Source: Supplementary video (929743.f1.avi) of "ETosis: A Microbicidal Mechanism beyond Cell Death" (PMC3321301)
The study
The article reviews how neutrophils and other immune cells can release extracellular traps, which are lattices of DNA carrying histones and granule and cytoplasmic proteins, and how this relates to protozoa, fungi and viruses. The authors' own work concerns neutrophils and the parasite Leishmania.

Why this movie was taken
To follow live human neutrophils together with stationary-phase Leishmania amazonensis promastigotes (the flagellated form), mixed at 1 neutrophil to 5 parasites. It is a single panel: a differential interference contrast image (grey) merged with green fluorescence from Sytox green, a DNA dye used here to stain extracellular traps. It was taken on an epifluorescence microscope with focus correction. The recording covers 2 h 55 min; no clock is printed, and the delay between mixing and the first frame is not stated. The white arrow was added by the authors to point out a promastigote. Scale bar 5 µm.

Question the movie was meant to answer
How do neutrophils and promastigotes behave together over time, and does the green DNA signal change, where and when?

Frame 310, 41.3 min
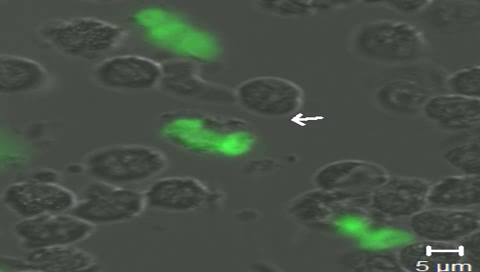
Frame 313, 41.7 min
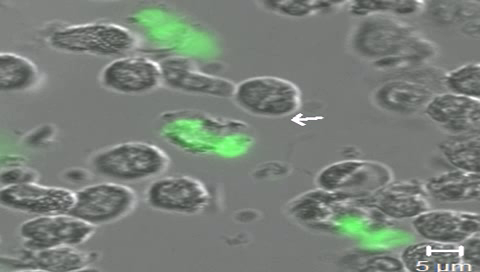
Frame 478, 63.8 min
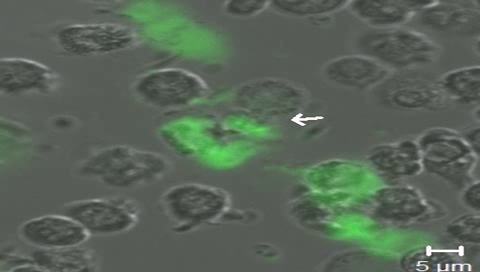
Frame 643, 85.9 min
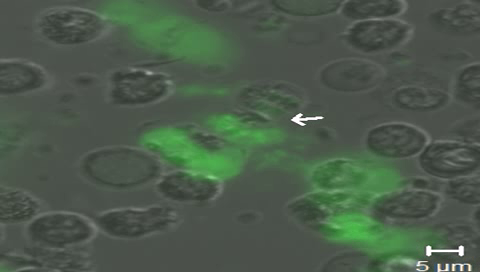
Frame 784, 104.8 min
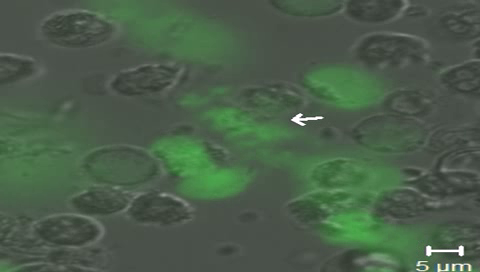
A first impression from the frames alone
A probable promastigote pivots about one fixed end at released DNA for about 48 min. Seen: a slender body with a flagellum-like tail keeps one end at the DNA edge while the other points in very different directions, from about 48 to 94-96 min. Inference: one end is held while the body stays free or actively moves, which differs from whole-body entanglement. The flagellar tip or the cell pole may be the sticky site. Attachment to glass or debris remains possible.

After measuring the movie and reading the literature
Parasite swings by one end at neutrophil DNA
In this movie one slender Leishmania-like parasite stays held by one end beside DNA spilled from a human neutrophil for about 53 minutes, swinging widely at first and less later, but whether the DNA itself holds it was not tested.

No test here can show that DNA does the holding: there is no DNase, no flagellar label, no control movie, and only one parasite. The one test of coupling that could be run came out against it. The held end does not follow the DNA edge in time (detrended correlation -0.07).

What is seen is still clear. A neutrophil near the top of the field has already released its DNA. From about 43 to 97 min a slender body with a thin tail, most likely a promastigote, stays with one end at the lower edge of that DNA. In the first 18 min, 34 of 37 body lines, spread over more than 110 degrees, pass within 0.5 um of one point, whichever of three image-aspect corrections is used; shuffled angles never do as well in 300 trials. The angle changes smoothly where its behaviour changes, so successive parasites are unlikely. This makes the first reader's observation correct, and its 48 min slightly short.

The held end is not strictly fixed. It shifts about 2 um outward while two spots nearby stay. That speaks against a rigid attachment to glass. But most of the shift precedes the movement of the DNA edge, and bending or sliding of the body could contribute. I therefore keep a DNA or cell-remnant anchor at about 0.65 and a glass or debris anchor at about 0.25.

The swing does not show swimming. Thermal motion would turn a rod of this size, held at one end, by about 14-35 degrees in 30 s; 28-29 degrees was measured. After about 62 min this falls to about 10 degrees. A neighbouring cell lyses and a neutrophil abuts the parasite at that time, so the cause is open. No Sytox signal is seen over the outer body, consistent with an intact membrane.

Which pole is held is unresolved: a filament is seen at the free end early and at the held end later. Two other rods linger at released DNA in this movie, including the one the authors marked; neither pivots for long.

The source paper already says promastigotes are caught by the meshes and cites this movie; all three of its figures were opened and none shows this behaviour. The nearest other opened work reports non-lethal entrapment of trypanosomes with reduced motility. What remains new is a measured description of one leash-like hold, a single case of known trapping whose mechanism is untested.

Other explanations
1. Held by glass or debris at the DNA edge (about 0.25, raised after). For: dark stationary spots lie within a few um; a stationary rod sits away from DNA for about 26 min; the pivot does not follow the DNA edge in time. Against: pivot shifts about 2 um while both spots stay, though bending or sliding could explain part. That the spots are on glass is inferred.
2. Several rods replacing one another (about 0.08). For: other rods pass (421-427); 574-586 and 697-724 are less clear. Against: continuity at 30 s, one early pivot, smooth angles.
3. Active swimming drives the swing: not excluded, not needed. For: the body bends (frames 361, 364). Against: the Brownian estimate reaches the same size; 30 s sampling cannot resolve a beat.
4. Cause of the narrower late swing: lower parasite activity, a neutrophil abutting the free end, or new DNA from the neighbour that lyses at 460-469. One event; cannot be separated.

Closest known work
Nearest opened: PMC3321301 (source): promastigotes of Leishmania trapped by human NETs, same movie. Left as new: only the dynamics of one one-ended hold.
PMC7649812 (opened at passages): T. brucei with bovine neutrophils; SEM shows NETs interacting with the flagellum; 50.17% motile against 66.24% without neutrophils, viability unaffected, authors conclude non-lethal entrapment. Differs in species; no pivoting parasite in the passages read; its video was not seen.
PMC3019466 (opened, meeting abstract): L. donovani promastigotes are trapped; lipophosphoglycan mutants are more susceptible; no tether dynamics.
PMC4682131 (opened at passages): L. amazonensis NET induction, restates trapping and histone killing.
PMC8712655 (opened at passages) and PMC4857439 (opened at passages): reviews; nothing on one-ended attachment in the passages read.
PMC2672475 (id recalled for the 2009 primary paper): could not be opened, so its figures and movies are unchecked.

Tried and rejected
My first reading, that the held end shifts with the spreading DNA, is withdrawn: overall direction and size agree, but timing does not (detrended Spearman -0.07; pivot 8.5 px against edge 1.3 px by frames 505-534). The raw 0.71 reflects shared drift in time. Pivot intervals of neighbouring epochs overlap (466-535: y 53.4-59.3), and the last window (715-724, n=3) gave y 52.1, which is unreliable.
A single pivot for frames 325-724 fits worse (median miss 0.39 um). First tracker run timed out. Spot matching failed in some frames. Straightened profiles put the dark body farther out later (centroid 2.9 to 5.3 um), but neutrophils contaminate the far end, so tether stretching is not claimed. Fate after 727: a rod beside the neutrophil at 769-841 may or may not be the same one. Frame 586 excluded (wrong fit). Search for a second pivoting rod: none convincing.

